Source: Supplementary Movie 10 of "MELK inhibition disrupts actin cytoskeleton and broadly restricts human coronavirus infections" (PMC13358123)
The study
The authors look for host kinases involved in infection by several human coronaviruses, and use the MELK inhibitor OTSSP167 to study what this kinase does in cells, including its relation to the actin cytoskeleton.

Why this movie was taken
It is the computer-rendered version of a magnified region (inset) of an uninfected Huh7 human liver cell culture treated with OTSSP167 (0.2 µM). F-actin was labelled live with the far-red probe SiR-actin and filmed on a confocal microscope, one image every 2 min; the methods give 3 h in total, the main text a 4 h observation period. Arivis Vision 4D software then detected filaments and traced them. What is shown is the tracing, not raw fluorescence: lines on a white background are reconstructed filaments. The paper does not explain the colours or the spheres; colours appear to separate individual traced objects. Single panel, no clock or scale bar. Companion movies show the raw inset and DMSO controls.

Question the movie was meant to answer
What happens over time to the traced F-actin in a cell treated with the inhibitor?

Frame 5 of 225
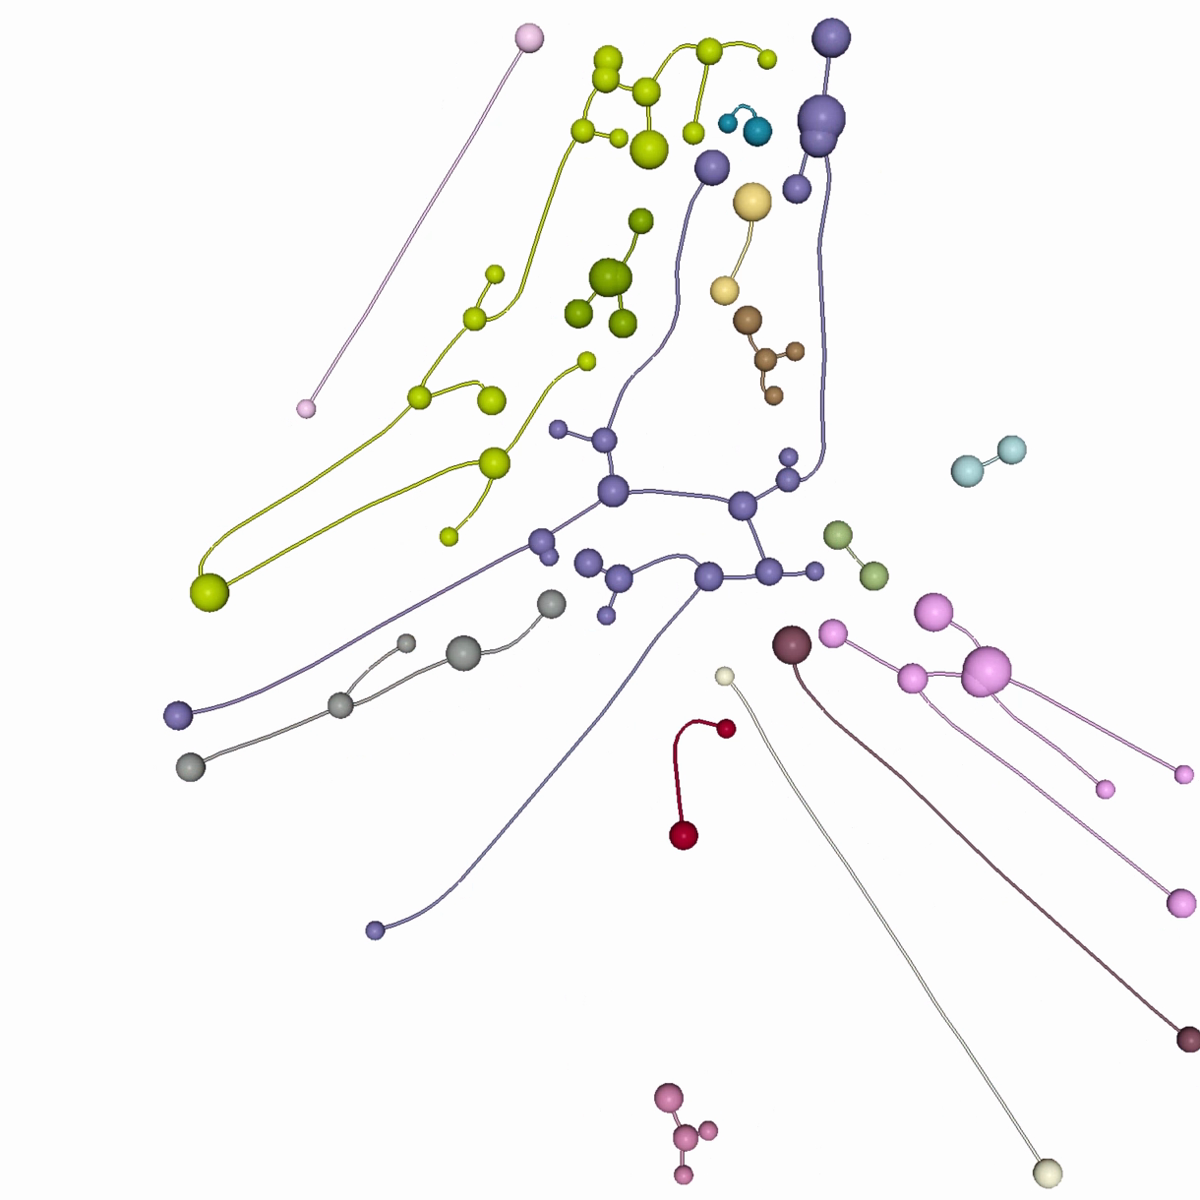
The system is the actin cytoskeleton of uninfected Huh7 liver cells. Actin monomers polymerise into filaments far thinner than a confocal microscope can resolve, so each traced line most likely represents a bundle. In spread cells generally, cross-linkers and myosin II gather filaments into contractile stress fibres, often anchored at focal adhesions, while assembly, severing and disassembly keep them turning over. The experiment asks whether this architecture persists when OTSSP167 inhibits MELK; the compound also hits Aurora B, BUB1 and Haspin (PMC4833387), so an effect need not run through MELK. SiR-actin derives from jasplakinolide and can itself stabilise F-actin (PMC12684325), which could mask some turnover.

At this early point the cell still has an extended bundle system. Long, nearly straight bundles fan outward from a central region, as expected of fibres under tension, although tension is not measured here. Several of them join a branched central network. In the raw companion this region is a broad, dense sheaf of near-parallel fibres that bends where it meets the fans, so the branches are partial traces of crowded actin, not a sparse web of links. Many of the short segments beside it lie on round spots of label and may not be bundles at all. The spheres sit at ends and junctions, so they are probably tracing nodes rather than adhesions or actin clumps. A single frame cannot show whether the inhibitor has already altered this network, so it serves as the reference.

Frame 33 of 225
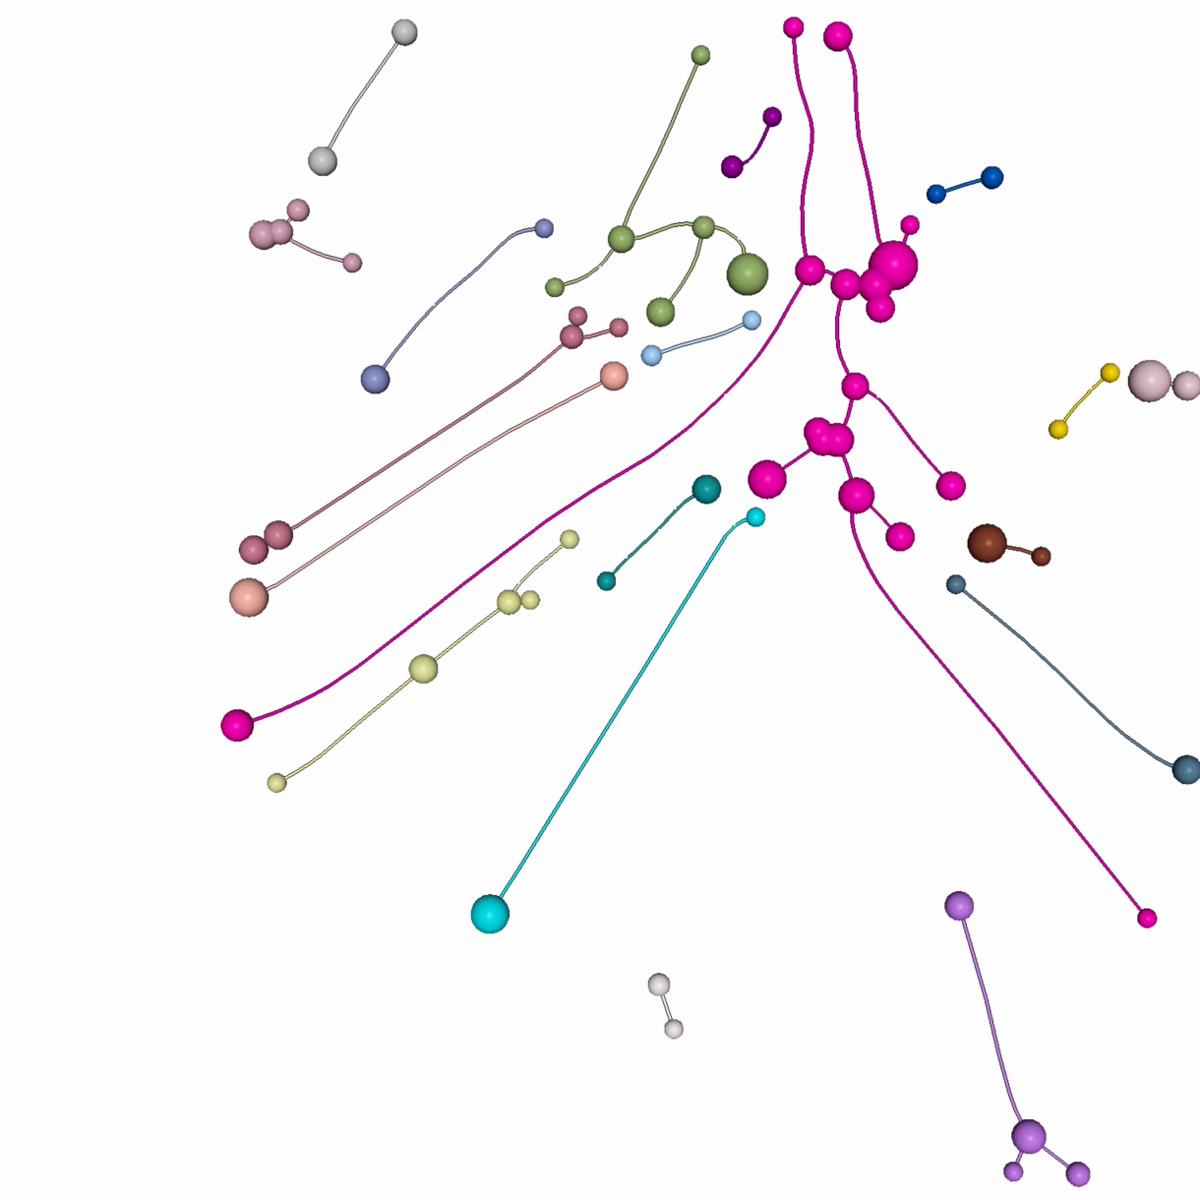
The central actin gathers into a slim column, and the left bundles swing with it. The web at first gains links, then its upper part narrows to about half its width while the cross-connection at its base rises along it by roughly a fifth of the field. The inner ends of the left bundles follow, so they now bend into the column. The raw companion shows a broad sheaf being compacted into a bright cable. Fewer traces therefore do not mean less actin here: fibres packed too close to separate are traced as one. In other cells, arcs fuse sideways into thicker, contractile bundles as they flow inward (PMC4714978); myosin II contraction of that kind is the likeliest cause, though myosin is not labelled. General brightening of the label in this period also raises the signal.

The left outer ends slide only a few percent of the field, together with the nearby cell edge, which fits lasting anchorage in a cell that shifts or drifts as a whole. On the opposite side the bundles fare worse: the group is reduced, and long peripheral fibres are replaced by shorter traces, by disassembly, unbundling or dimming.

Individual junctions come and go, and object identities are reassigned between frames, so only the overall trend is trustworthy. Whether OTSSP167 drives this compaction cannot be told from this cell.

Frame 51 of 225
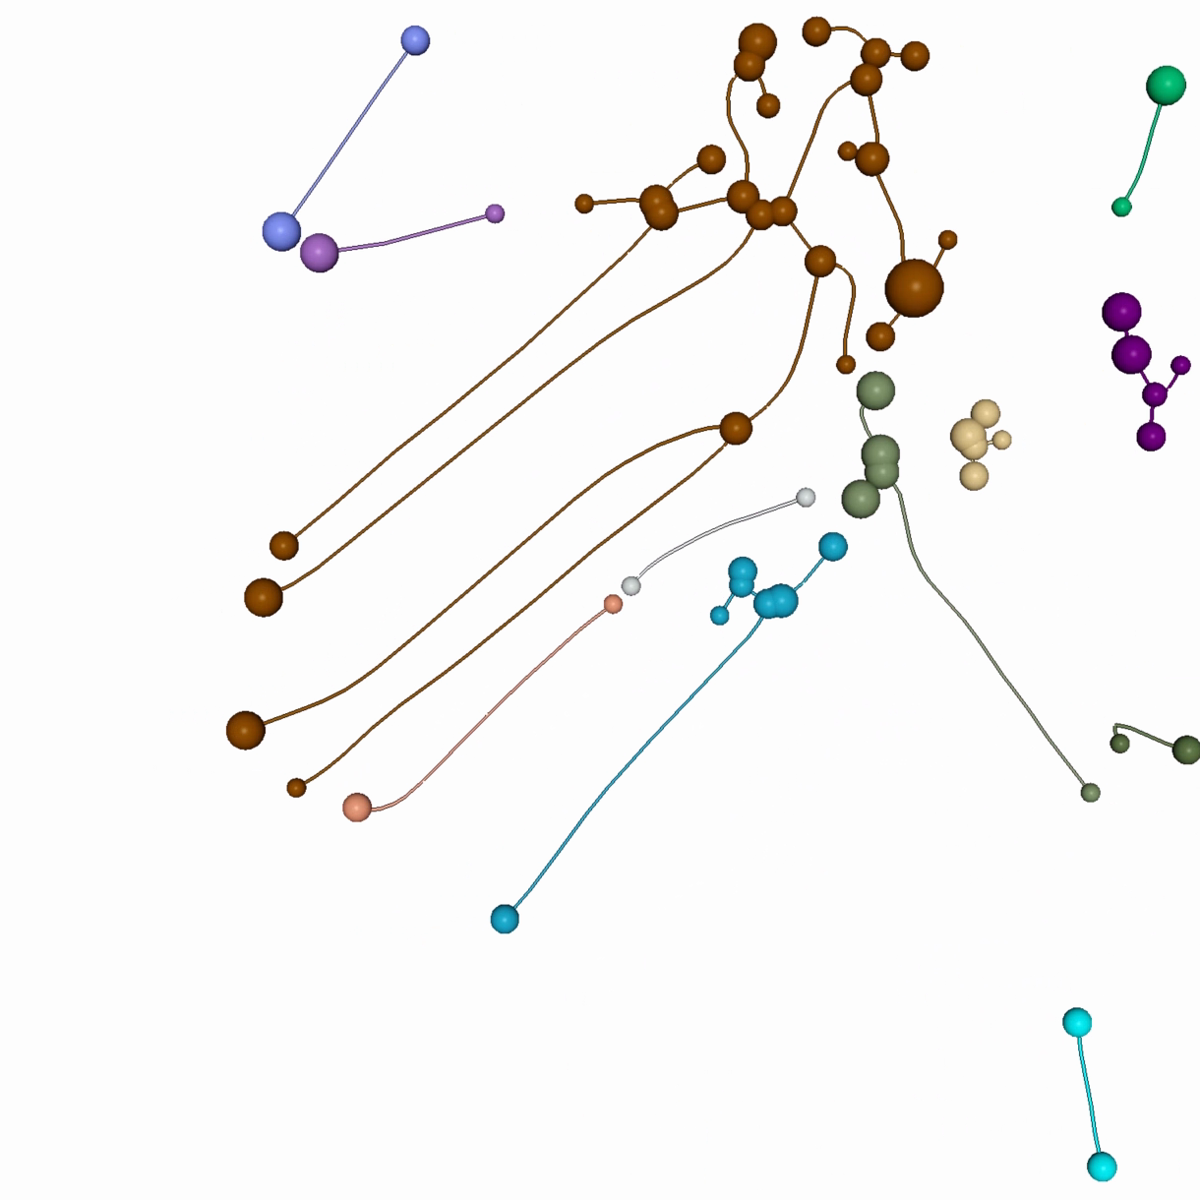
The actin system is becoming lopsided: the bundles on the left keep their long-range organisation while the link below the central column loses its continuity. Those bundles persist with nearly fixed outer ends, which fits lasting anchorage, although adhesions are not labelled. Two that ran side by side now converge on a fork that, once formed, stays in place, and four trace back to the upper hub. Cross-linking or myosin-driven sliding could zip neighbours together, though brightening of an existing link would be traced the same way.

The part below the hub separates from it and rejoins twice before ending apart. The raw companion shows only diffuse, dim actin there, beneath a column that remains intensely bright. Repeated breaking therefore suggests a weak link near the detection limit, thinned by disassembly or unbundling, rather than one clean rupture. On the right, the long descending bundle is traced over a shorter length, and its outer neighbour is reduced to a short piece.

The loss is therefore regional: the compacted column and the left bundles hold while the right side fades. Whether OTSSP167 causes this cannot be judged from this movie alone.

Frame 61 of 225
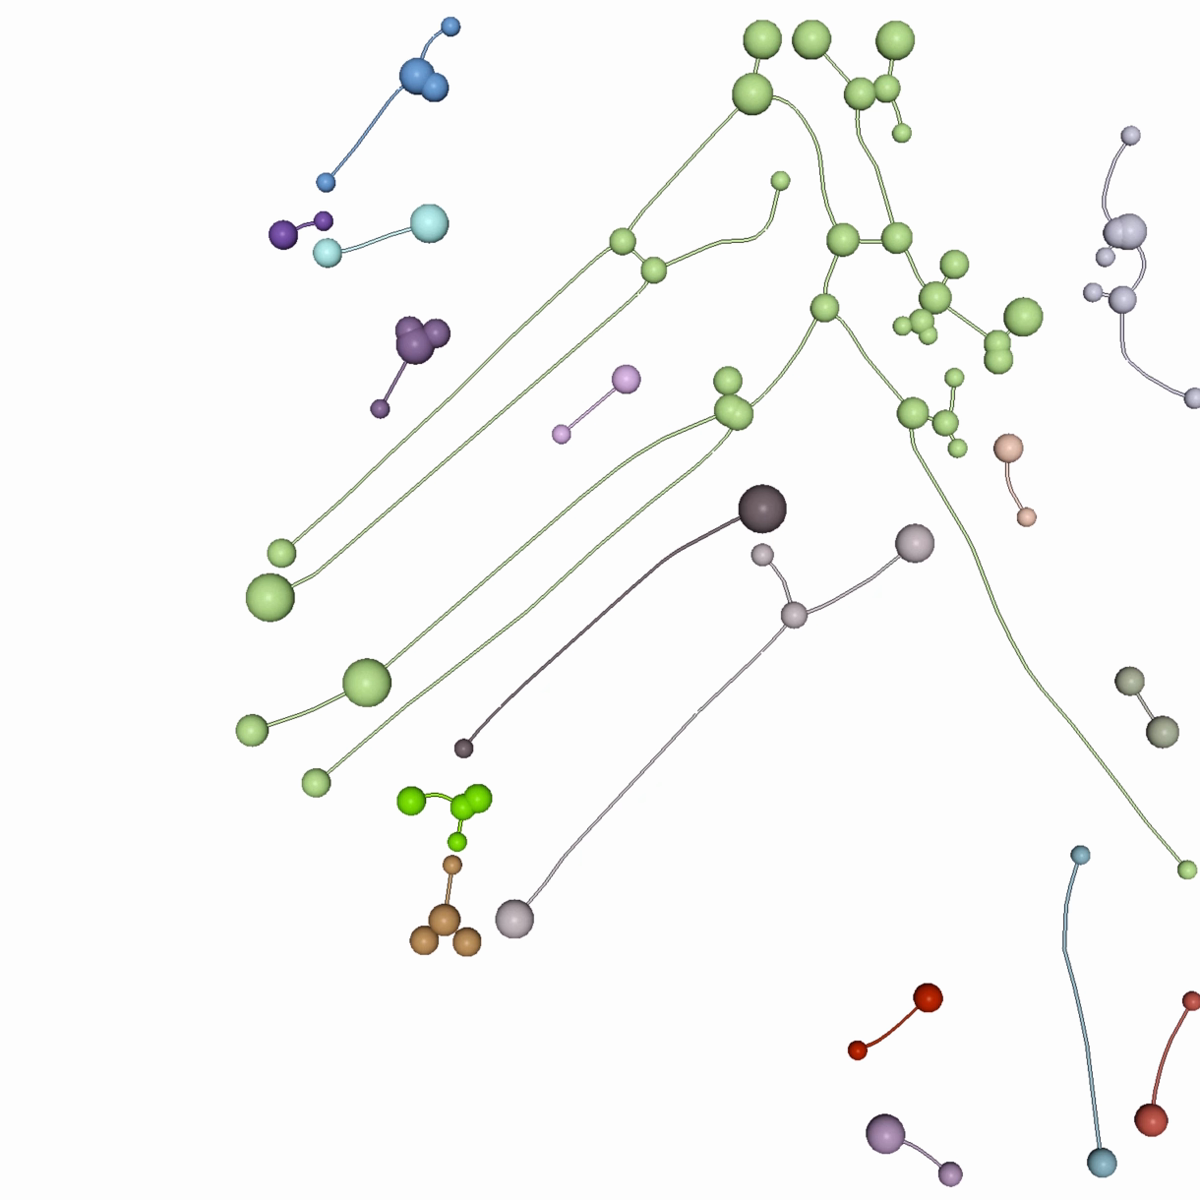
The actin system regains a continuous path through its centre: the upper hub reconnects to the long descending bundle on the right, now traced again to the edge of the view. The link returns partway through the interval and then persists. This corrects the earlier reading that the column stayed apart and the right side was being lost. Return along nearly the same course suggests that thin actin persisted below detection, though new polymerisation or cross-linking could also have reinforced it.

On the left, the long bundles keep their direction and mostly stable outer ends, while their inner connections change. The uppermost now runs directly to the top of the network and, by the end, links to its neighbour, which had temporarily separated; the lower fork stays put. Cross-linker exchange probably allows such rewiring without dismantling the bundles.

More short traces appear at the periphery, but they flicker too much to establish fragmentation. So far, the treated cell shows remodelling rather than steady collapse.

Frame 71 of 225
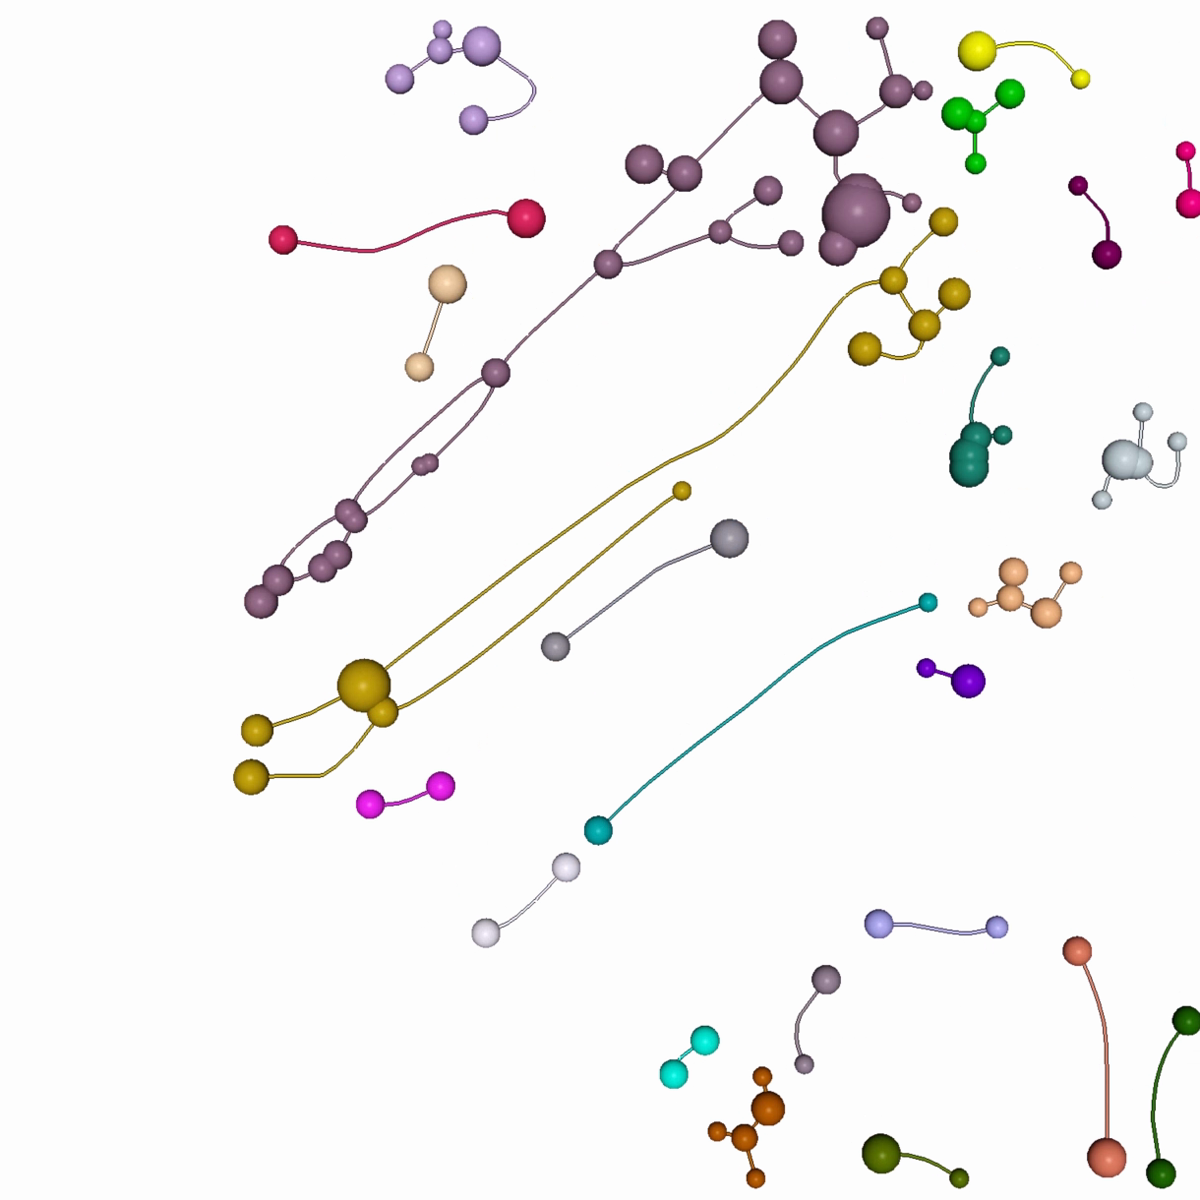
The traced centre comes apart again, while the left bundles stay aligned. The long descending bundle on the right detaches early, shortens to a fragment and then drops out of the tracing, so the recovery in my last note was short-lived. The raw companion still shows it as a faint band at this time, so it has thinned below detection and not vanished. The upper hub later loses its path to the lower left pair, whose longer member ends up linked to a small branched cluster beside the hub. That pair's inner fork, which I called stable, is also gone; a cross-link near the outer ends now joins it instead.

The upper left pair converges at its outer ends, then by the end shares one inner shaft with ladder-like links below. Cross-linking may be drawing these neighbours together, though bundles too close to resolve would be traced alike. The lowest long bundle now has a gap along its course, suggesting local thinning below detection rather than loss of the whole fibre.

Short traces multiply along the lower edge of the cell and on the right. In the raw companion the former line ragged edges and gaps that open as the margin retracts, and many of the latter are round spots, so they are not pieces of broken bundles. Mostly steady left outer ends argue against wholesale release of anchorage there. Whether OTSSP167 drives this remains untested here.

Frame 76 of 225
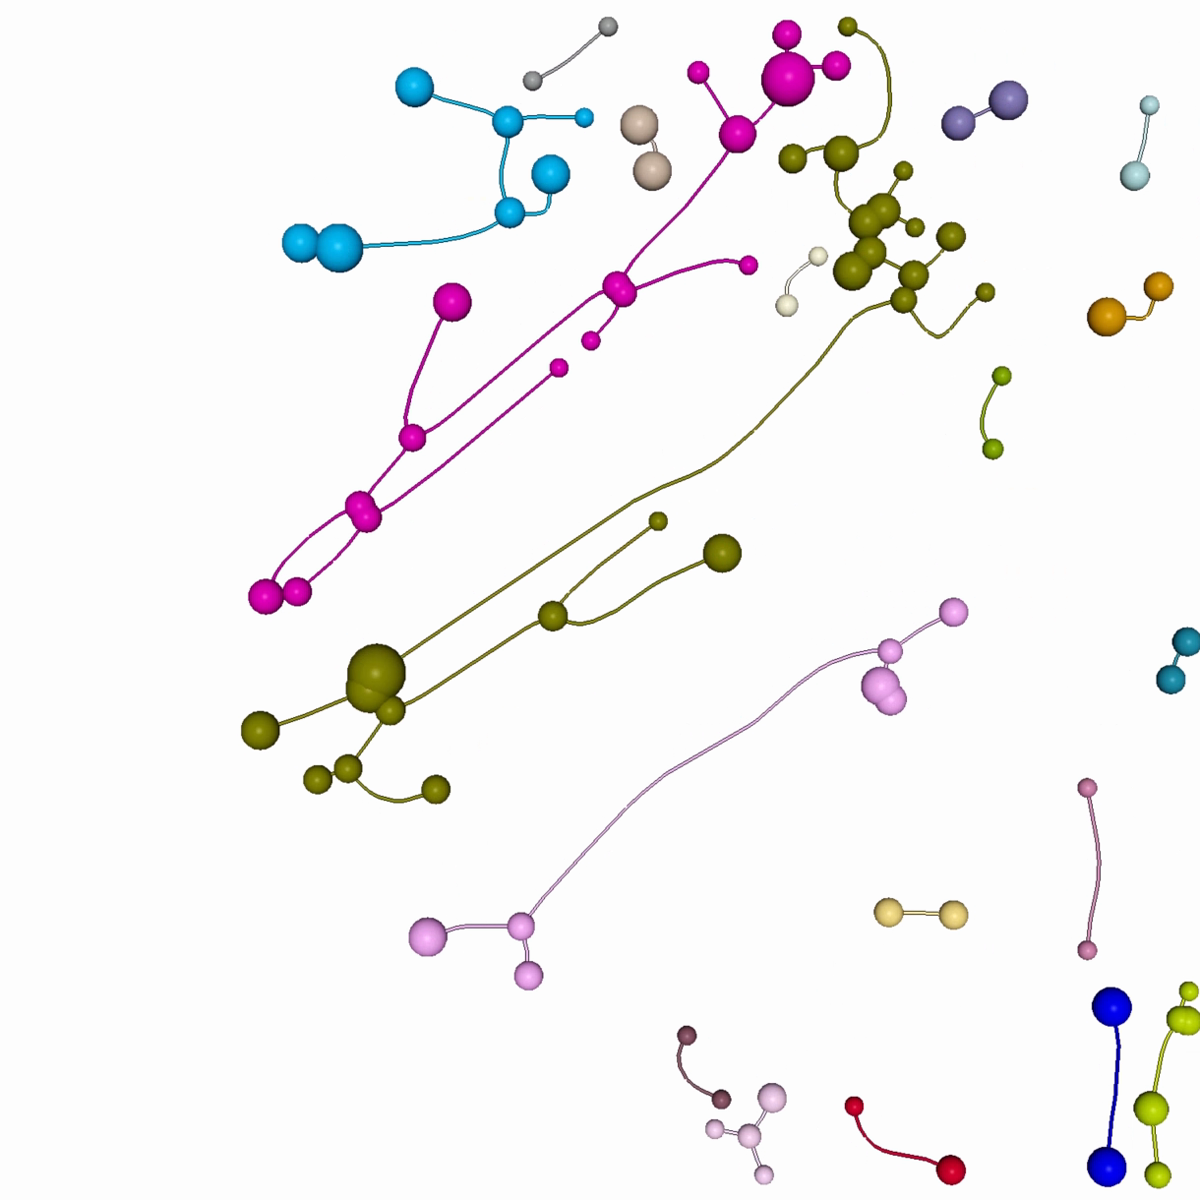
The central actin network swaps partners while the left bundles hold their course. The small branched cluster beside the hub, still separate partway through, is joined to the core of the hub by the end, giving the lower left pair a continuous path inward again. The upper left pair remains attached to the hub at first, then ends on a separate small branch at the top. Local cross-linking, severing or small shifts between neighbouring bundles could reroute these connections, but so could faint links crossing the detection threshold.

The gap in the lowest long bundle closes along the same line, supporting my reading of local thinning over loss of the fibre. A short neighbouring segment likewise becomes a branch of the lower pair. The shared inner shaft I described in the upper pair did not last: its members are traced separately again, while their cross-link near the steady outer ends persists. The long descending bundle on the right has not returned to the tracing, although a faint band still marks its course in the raw companion.

